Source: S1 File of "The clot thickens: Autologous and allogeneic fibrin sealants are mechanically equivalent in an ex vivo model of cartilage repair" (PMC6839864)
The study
The authors compare fibrin sealants made from commercial pooled (allogeneic) or patient-blood (autologous) fibrinogen and thrombin, testing how they hold a cartilage graft to the surrounding cartilage.

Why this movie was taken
It shows the loading test used to measure local strains. A 3 mm core was removed from a neonatal bovine cartilage cylinder, packed with BioCartilage (dehydrated, particulated human cartilage) mixed with platelet-rich plasma, and capped with fibrin sealant. The construct was cut in half, stained with the fluorescent dye 5-DTAF (green, a general protein stain), glued by its deep zone to a fixed plate, bathed in equine synovial fluid, compressed 15% and left 30 min. A glass plate against its surface was then slid back and forth at 1 mm/s during confocal imaging. Graft is on the left, native cartilage on the right, their interface in the centre. Which sealant was used and the frame interval are not stated. Scale bar 200 µm.

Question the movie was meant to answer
How do the graft, the cartilage and the interface between them move and deform during shear loading?

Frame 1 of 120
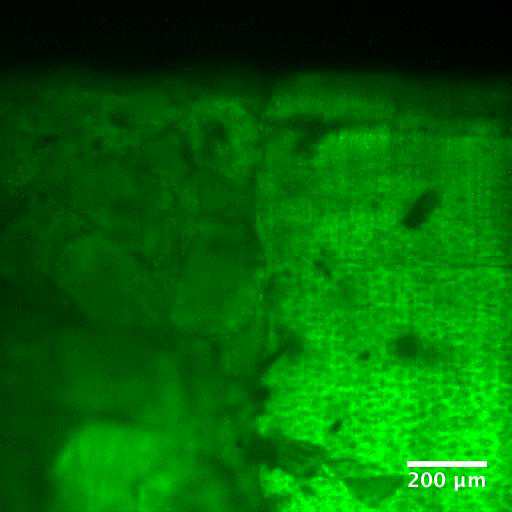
The construct joins two very different solids. Native cartilage is a continuous collagen network swollen by proteoglycans. The graft is a packing of cartilage particles wetted with platelet-rich plasma, which has probably clotted between them, under a fibrin cap. In intact joints, pressurised fluid carries much of the load and synovial fluid lowers surface friction, while the collagen-proteoglycan matrix resists shear. After 30 min of compression much of that fluid pressure has probably relaxed, leaving the solid matrix and its glue to take the load. With the deep zone fixed, friction from the sliding glass will shear the tissue from its surface down, testing whether graft and cartilage deform together or slip apart.

This frame is a starting position for later displacements; it cannot show whether the tissue is unloaded or already sheared. DTAF labels the native matrix strongly, and its fine mottling in the deeper tissue probably reflects chondrocyte lacunae; the larger dark ovals may be vascular canals, common in immature cartilage. The graft is dimmer and patchy, with angular blocks, probably cartilage particles, separated by darker seams of clot or fluid. The two sides abut closely along the upper cut edge, except for a dim but stained wedge at the very surface, perhaps sealant. Deeper down, dark notches suggest incomplete filling or cutting damage. Close contact does not prove bonding.

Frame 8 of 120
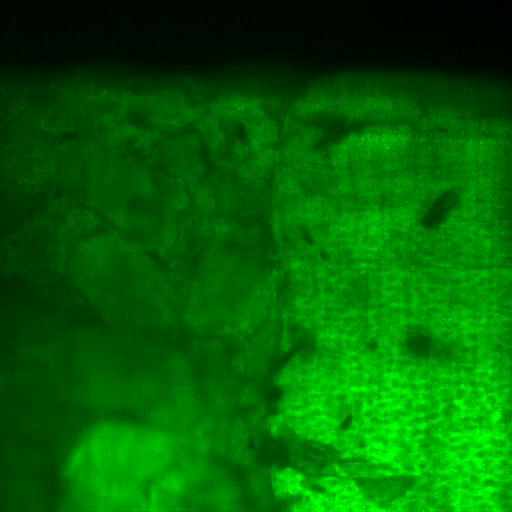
The sliding glass is now dragging the tissue toward the native side, and graft and cartilage are shearing together. Displacement builds smoothly, already slowing a little, and falls with depth: roughly 50-55 µm near the surface, about 45 µm at the oval void in native matrix, and about 30 µm low in the field. The gradient is the added shear strain, 3-4% on average. The motion shared by the whole view probably comes from deformation of tissue below it toward the glued base, although slight movement of the mount cannot be excluded.

At matching depths, pores in the graft and landmarks in the native cartilage shift by similar amounts, and the cut edge keeps its contact. Traction is therefore being shared across the junction so far. The graft is not simply being pushed into the cartilage: the ring-shaped graft particle beside the seam moves about 6 µm farther than graft pores behind it, and native matrix moves slightly more than the cut edge, so material on both sides is lengthening a little. Sealant adhesion would explain the shared motion, but the glass may also be dragging both surfaces directly. The small dark pits near the interface change shape and separate, suggesting local deformation or tissue moving through the optical plane.

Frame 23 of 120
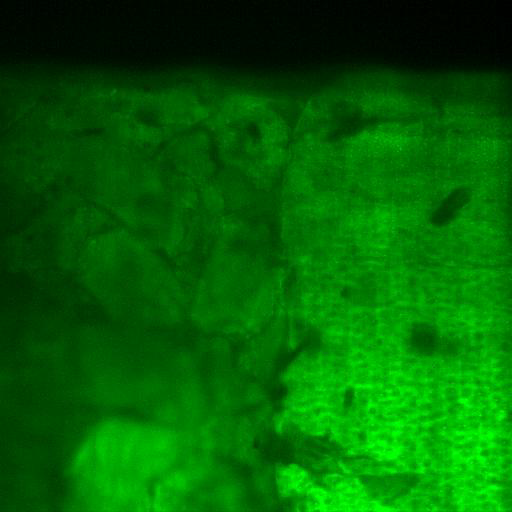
The glass appears to have passed from loading the tissue to sliding over it. Graft and cartilage lean further toward the native side for about the first third of this interval, then almost stop, creeping by less than 1 µm per frame, with no reversal yet. If the glass is still moving, its friction is now nearly balanced by elastic shear resistance in the collagen-proteoglycan matrix and the packed particles, a near-steady sliding state. The extra shift is 24-35 µm in shallow tissue and at the oval void but only about 12 µm or less near the bottom of the field, so the added strain is again mostly shallow.

The cut edge keeps its contact, and the ring-shaped graft particle advances slightly farther than the oval void, so traction is still shared. Graft pores farther from the seam lag the ring particle, so the packing is not being squeezed against the cartilage; drag on both surfaces could still move them together without a strong bond.

The small dark pits are poor strain markers: they travel sideways with the matrix but drift tens of µm toward the surface while nearby matrix rises only about 10 µm. They may be slanted canals cut at a changing level as tissue shifts through the optical section, or debris on the cut face.

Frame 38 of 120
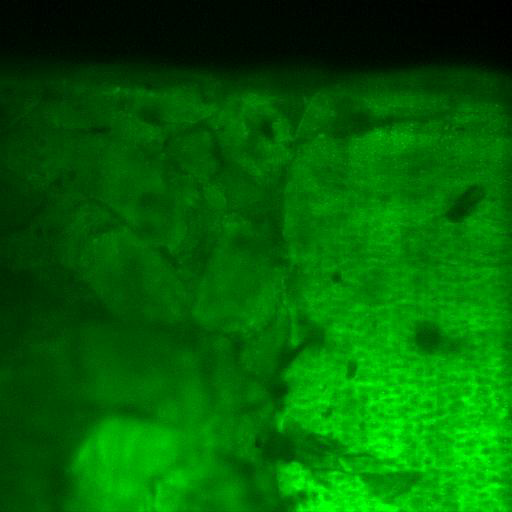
The shallow tissue is still being drawn toward the native side, slowly and with no reversal, quickening around the middle of the interval, so my reading of a settled sliding state was premature. Sustained friction may be making the matrix creep as fluid redistributes and packed particles rearrange, although glass that is still partly gripping would look similar.

The motion is now uneven. The oval void advances 37 µm and the nearby surface tissue 18-24 µm, the deeper void about a quarter as far as the oval one, and the lowest graft block hardly shifts. At the oval void's depth, the cut edge and adjacent graft advance less than 10 µm, so native cartilage seems to stretch away from the edge. The void overstates this: matrix beside it at the same depth moves only about 15-25 µm. The void may therefore be a slanted cavity whose outline shifts as tissue passes through the optical section, leaving a real stretch of a few percent at most. The ring particle's dark core also outruns its rim.

The dim wedge at the top of the seam stays stained, far brighter than the bath, so no empty gap has opened. Sealant adhesion could be holding the edge back, but the deep, already dark notches show no obvious spread either way.

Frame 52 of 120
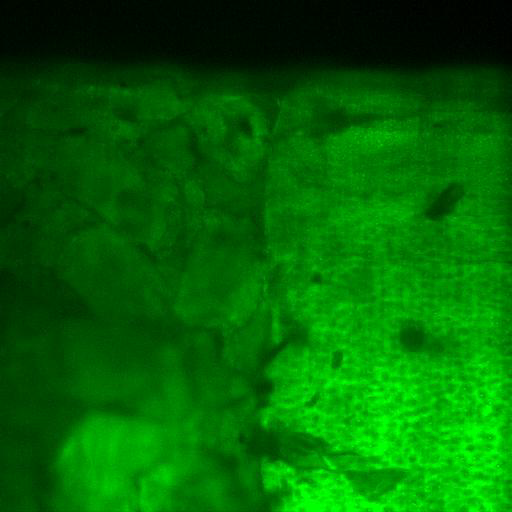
The tissue has reversed and is springing back toward the graft side. For most of this interval it held nearly still at its furthest lean, so the earlier creep had stalled, with friction and matrix elasticity roughly balanced or the glass paused at the end of its stroke. Then both sides started back together. Surface features return about one and a half times as far as the deepest ones, which unwinds roughly 2-3% of average shear. Stored elastic strain in the collagen-proteoglycan matrix and packed particles probably drives part of this, with glass friction, if it has reversed, adding to it.

Native cartilage and graft return by similar amounts at matching depths, and the upper seam and deep notches show no clear widening. Adhesion would explain this, but recoil toward rest need not pull the joint hard. Because the oval void and cut edge now move almost equally, the native stretching I suggested earlier looks less likely, or at least has not yet recovered.

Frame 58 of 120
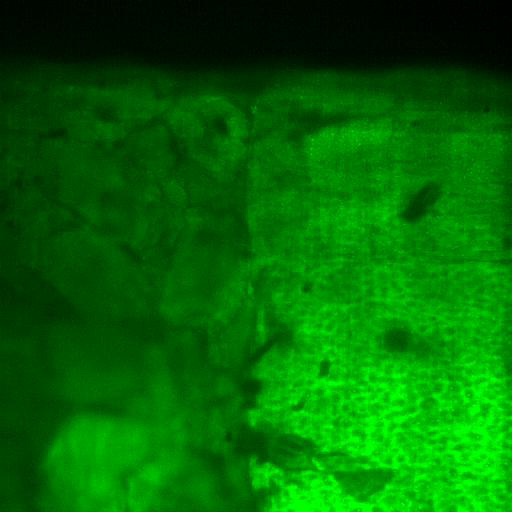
The construct keeps unwinding toward the graft side, with shallow tissue slowing only modestly, from about 12 to 10 µm per frame. Free elastic recoil would be expected to fade sooner, so the glass has probably reversed and is now drawing the matrix back while still partly gripping it, with recoil adding to the early part. Surface features and the oval void return roughly 1.6-2 times as far as the deepest landmarks, and the slanted top of the seam stands more upright, so shear is being removed mainly from shallow tissue.

At the oval void's depth, the void moves about 30% farther than the cut edge, but matrix beside it only about 10-25% farther. The cartilage between matrix and edge therefore shortens by perhaps 1-3%, which fits a small earlier stretch now recovering. Graft beside the edge keeps pace and the seam stays closed, but cartilage pressing into graft would also close it, so adhesion remains unproven. Several small pits drift deeper relative to nearby matrix, opposite to their earlier drift. Their direction follows the stroke, as expected of slanted canals crossed by a shifting optical section; debris moved to and fro by fluid is not excluded.

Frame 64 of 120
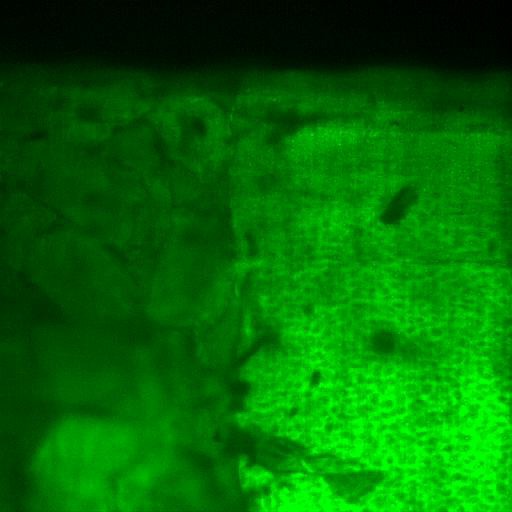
The glass is still drawing both tissues toward the graft side at a slowly falling rate, about 8-10 µm per frame in shallow tissue, so continued drag fits better than recoil alone. The oval void travels about twice as far as the deepest landmarks, and the cut edge, nearly upright before, now leans slightly toward the graft from its deep end to its surface. The shallow matrix may therefore be passing its unloaded shape into reverse shear.

Matrix beside the oval void moves only a few µm farther than the cut edge, so the cartilage between them shortens by about 1-2%, less than the void itself suggests. Shallow graft farther from the seam lags the ring particle near it by about 10 µm, suggesting that the graft is also shortening as cartilage presses into it. The seam remains closed without clear slip, but this pressing alone could hold it together.

A dark slit appearing just inside the upper cut edge drifts deeper across the matrix, as does a nearby pit. This argues against a new crack, which should stay with its matrix; a slanted canal entering the optical section or debris on the cut face would both fit.

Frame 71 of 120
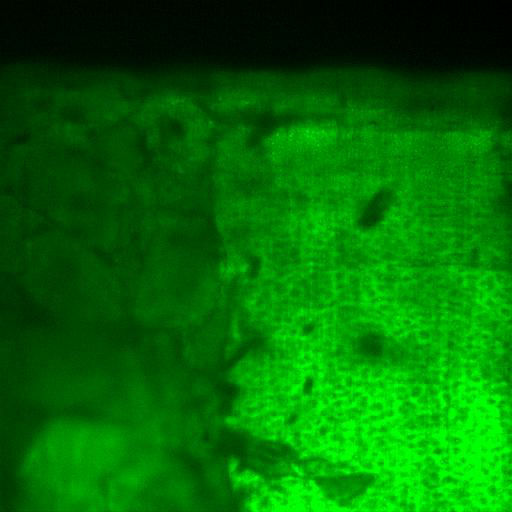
The glass keeps dragging the construct toward the graft side, adding about 4% average shear in this direction, but the pace is now dropping, from about 8.5 to under 7 µm per frame in shallow tissue. The oval void moves roughly twice as far as the deepest landmarks, and the cut edge now leans more clearly toward the graft. Collagen-proteoglycan matrix and packed particles are probably storing new elastic strain, and the slowing suggests that this resistance is approaching the friction the glass can supply.

Shortening across the stroke is modest in native tissue: matrix beside the void moves only a few µm farther than the cut edge, about 1%, while the void itself again moves more. In the graft it is clearer, since shallow pores far from the seam lag the ring particle by 14 µm, as expected of loosely packed graft being compressed. The seam stays closed. The dim stained wedge between the ring particle's shoulder and the native corner has narrowed since the opposite lean and now reads as a dark oblique line near the surface, so it is not a new separation.

The slit slides deeper relative to the matrix, so it is unlikely to be a crack fixed in the tissue.

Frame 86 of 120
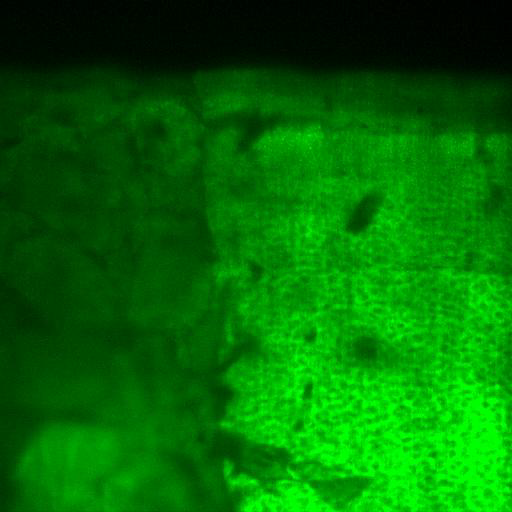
The construct has reached its furthest lean toward the graft and is now being held there. Drag continues through roughly the first third of this interval, adding a little over 2% average shear: surface landmarks and the oval void move two to three times as far as the deepest ones. Both tissues then almost stop, mirroring the earlier hold on the native side. Either glass friction is now balanced by elastic resistance in the collagen-proteoglycan matrix and packed particles, so the glass slips over them, or the glass is pausing at its turn. Strain is being held, with no recoil yet.

Native matrix beside the oval void moves only slightly farther than the cut edge, so native shortening has nearly levelled off. The ring particle shifts about 10 µm farther than outer graft pores and somewhat farther than the edge beside it, so the graft is still packing slightly. The dim wedge beside the particle has narrowed further, to a line reaching the surface about 55 µm wide, so no gap is opening there. The particle's core again moves farther than its neighbours, which fits local rotation or tilt out of plane.

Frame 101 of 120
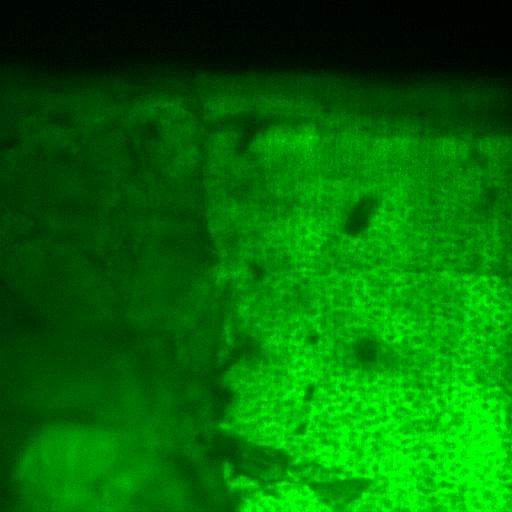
The construct stays at its furthest lean toward the graft throughout this interval, with its deeper tissue almost motionless sideways. The strained collagen network and packed particles therefore do not recoil, so the glass is either sliding at its friction limit or pausing while still holding them.

Late on, shallow matrix creeps 6-8 µm further toward the graft, and the native surface sinks by about 10-20 µm, most where it is farthest from the seam. Oval void, deep void and deepest notch sink together by only about 5 µm, so the extra compression is concentrated above the void; in other cartilage the surface region is the most compliant in shear (PMC13648577) and is often the softest in compression. The late start of the surface drop suggests a change in how the glass bears down, such as slight tilting, on top of a slow drift deeper shared by both tissues. Movement out of focus could exaggerate the dimming surface's descent.

The graft surface responds unevenly: one shallow stretch sinks by a similar amount while its neighbour does not, so pressure is probably patchy over the packed particles. The ring particle's core shifts up to about 15 µm while the nearby seam, which stays closed, hardly moves. Adhesion is still not separable from contact.

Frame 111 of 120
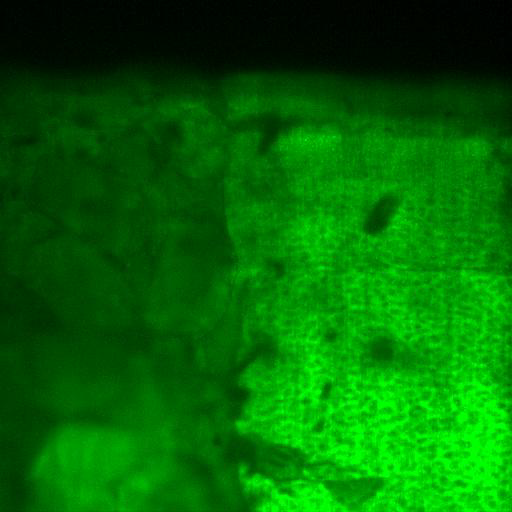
The construct has reversed again and is moving back toward the native side. For about the first half of the interval both tissues stayed held at their furthest lean; then they started back together, fastest just after the turn, at about 13 µm per frame in shallow tissue, and easing slightly. Surface landmarks return about one and a half times as far as the deepest ones, removing roughly 2% of average shear, much like the first reversal. Stored strain in the collagen-proteoglycan matrix and packed particles is therefore recoverable, probably released as the glass reverses and begins dragging the other way.

The oval void and cut edge move almost equally, so native matrix between them has hardly changed length. The graft's ring particle broadly keeps pace with the edge. The dim stained line at the top of the seam is about as wide as during the hold, and no gap opens deeper down. Adhesion would explain this, but so would shared drag while earlier squeezing relaxes. The depressed native surface shows no clear rebound.

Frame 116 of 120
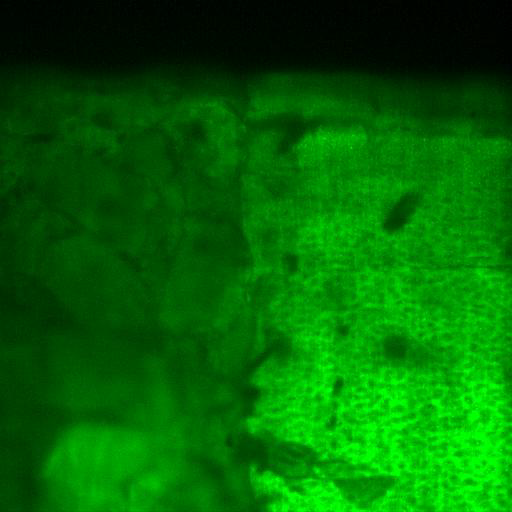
The glass keeps drawing both tissues toward the native side, slowing only a little, and undoes most of the opposite lean. Surface features advance nearly twice as far as the deepest native landmarks and graft block, removing roughly another 3% of average shear, and the cut edge is now nearly upright. The collagen-proteoglycan matrix and packed particles are therefore probably near their unsheared shape, and the sustained pace again suggests a partly gripping glass, not recoil alone.

The earlier squeezing is starting to relax. The oval void outruns the cut edge by about 10 µm, but matrix beside it by only about 4 µm, so native lengthening is around 1%. Shallow graft far from the seam lags the ring particle by about 10 µm, as if the packed graft were lengthening. The particle keeps up with the native edge and no gap opens. That is modest support for adhesion, though the glass may be pulling both sides directly.

The ring particle's rim sharpens again, favouring reversible tilt. Some pits drift toward the surface, opposite to the previous stroke, consistent with slanted canals crossed by a shifting optical section or with debris moved by fluid.

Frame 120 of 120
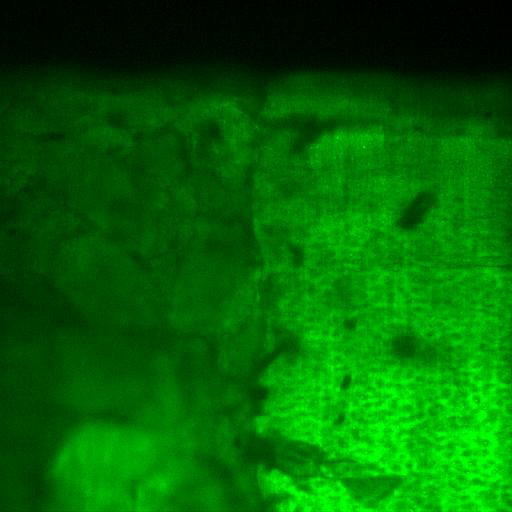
The glass is still drawing the construct toward the native side at a nearly even rate as the movie ends mid-stroke. Surface landmarks travel about twice as far as the deepest graft block and native notch, adding another 2-3% average shear. The cut edge is roughly upright, so the matrix is probably crossing its unsheared shape again, with most deformation still shallow.

Matrix beside the oval void moves a few µm farther than the cut edge, lengthening the cartilage between them by about 1%, and outer graft pores lag the ring particle by 7-9 µm. Both materials are therefore relaxing or stretching across the stroke, as in the first frames, so the joint is more likely being unloaded or pulled than pressed shut.

The dim stained wedge at the top of the seam has widened slightly since the opposite lean but shows no empty gap, and the edge shows no sustained slip. Adhesion is a good explanation, though residual compression and drag on both sides could also keep it closed. Pits again drift toward the surface, as they did on the first stroke in this direction.

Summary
Friction from the sliding glass shears a construct fixed at its base, while the collagen-proteoglycan matrix and packed particles resist. Frame 1 is already mid-stroke, moving toward the native side. The motion slows sharply by about frames 12-14, then creeps until both tissues reverse at frames 46-47. They cross to the opposite lean around frame 64, reach it by about frame 76 and are held, with a late surface creep, until reversing again at frames 106-107. Reversals 60 frames apart, and a frame 120 that nearly matches frame 1 while moving the same way, mean the movie covers about one cycle; its deformation is largely recoverable. Between the two extremes, shallow native tissue swings about 290-310 µm but the deepest landmarks only about 130-155 µm, so strain is greatest in shallow tissue. Motion is fastest just after each reversal. Holds suggest sliding at the friction limit or pauses of the glass, whose position is not visible. No real time scale is given; if shallow tissue never outran the 1 mm/s glass, frames are at least about 13 ms apart.

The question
Partly. Graft and cartilage move together in both directions and shear more near the surface than deep down. Below the shallowest tissue they swing by nearly equal amounts at matching depths (about 200 and 220 µm at the oval void's depth). The interface follows without an empty gap or lasting slip: its edge returns to within about 10 µm by frame 120. The dim stained wedge at the top of the seam is about 85-90 µm wide at the native lean (frame 46) and 55 µm at the graft lean (frame 106), so it deforms with the stroke and may be sealant. Strain along the sliding direction is uneven but small in native matrix, a few percent; the oval void overstates it, because it swings about a quarter farther than matrix beside it. The graft near the seam lengthens and shortens more. The ring particle shifts relative to the seam, so small local slip or tilt remains possible. One unidentified sealant, with no unglued control, cannot separate adhesion from contact and shared drag.

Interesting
1. Shallow native cartilage shears more than shallow graft: over roughly the top 230 µm tracked, about 34% peak to peak against 14%. Other neonatal bovine cartilage is far more compliant in shear near its surface (PMC13648577), whereas packed graft has no such layer; weaker drag on the graft could also explain it. Moderately sure; map surface traction and strain on both sides, with and without sealant.

2. Both tissues rise and sink by roughly 20-40 µm through the cycle, highest about 6-12 frames after the first reversal and lowest near the second. The fine mottling changes with the stroke and only partly returns. Shear may be coupled to compression or the glass may tilt, and tissue probably also moves through the optical plane. The motion is clear, the cause is not; record glass height and normal force, take z-stacks, then rotate the sample 180°.

3. Dark pits drift along the depth axis, up to about 140 µm relative to the matrix, reversing with the stroke. They are probably slanted canals crossed by a shifting optical section, or debris on the cut face; either way they and the oval void are risky strain markers. Low confidence on identity; z-stacks at held positions, or photobleached grid lines, would settle it.

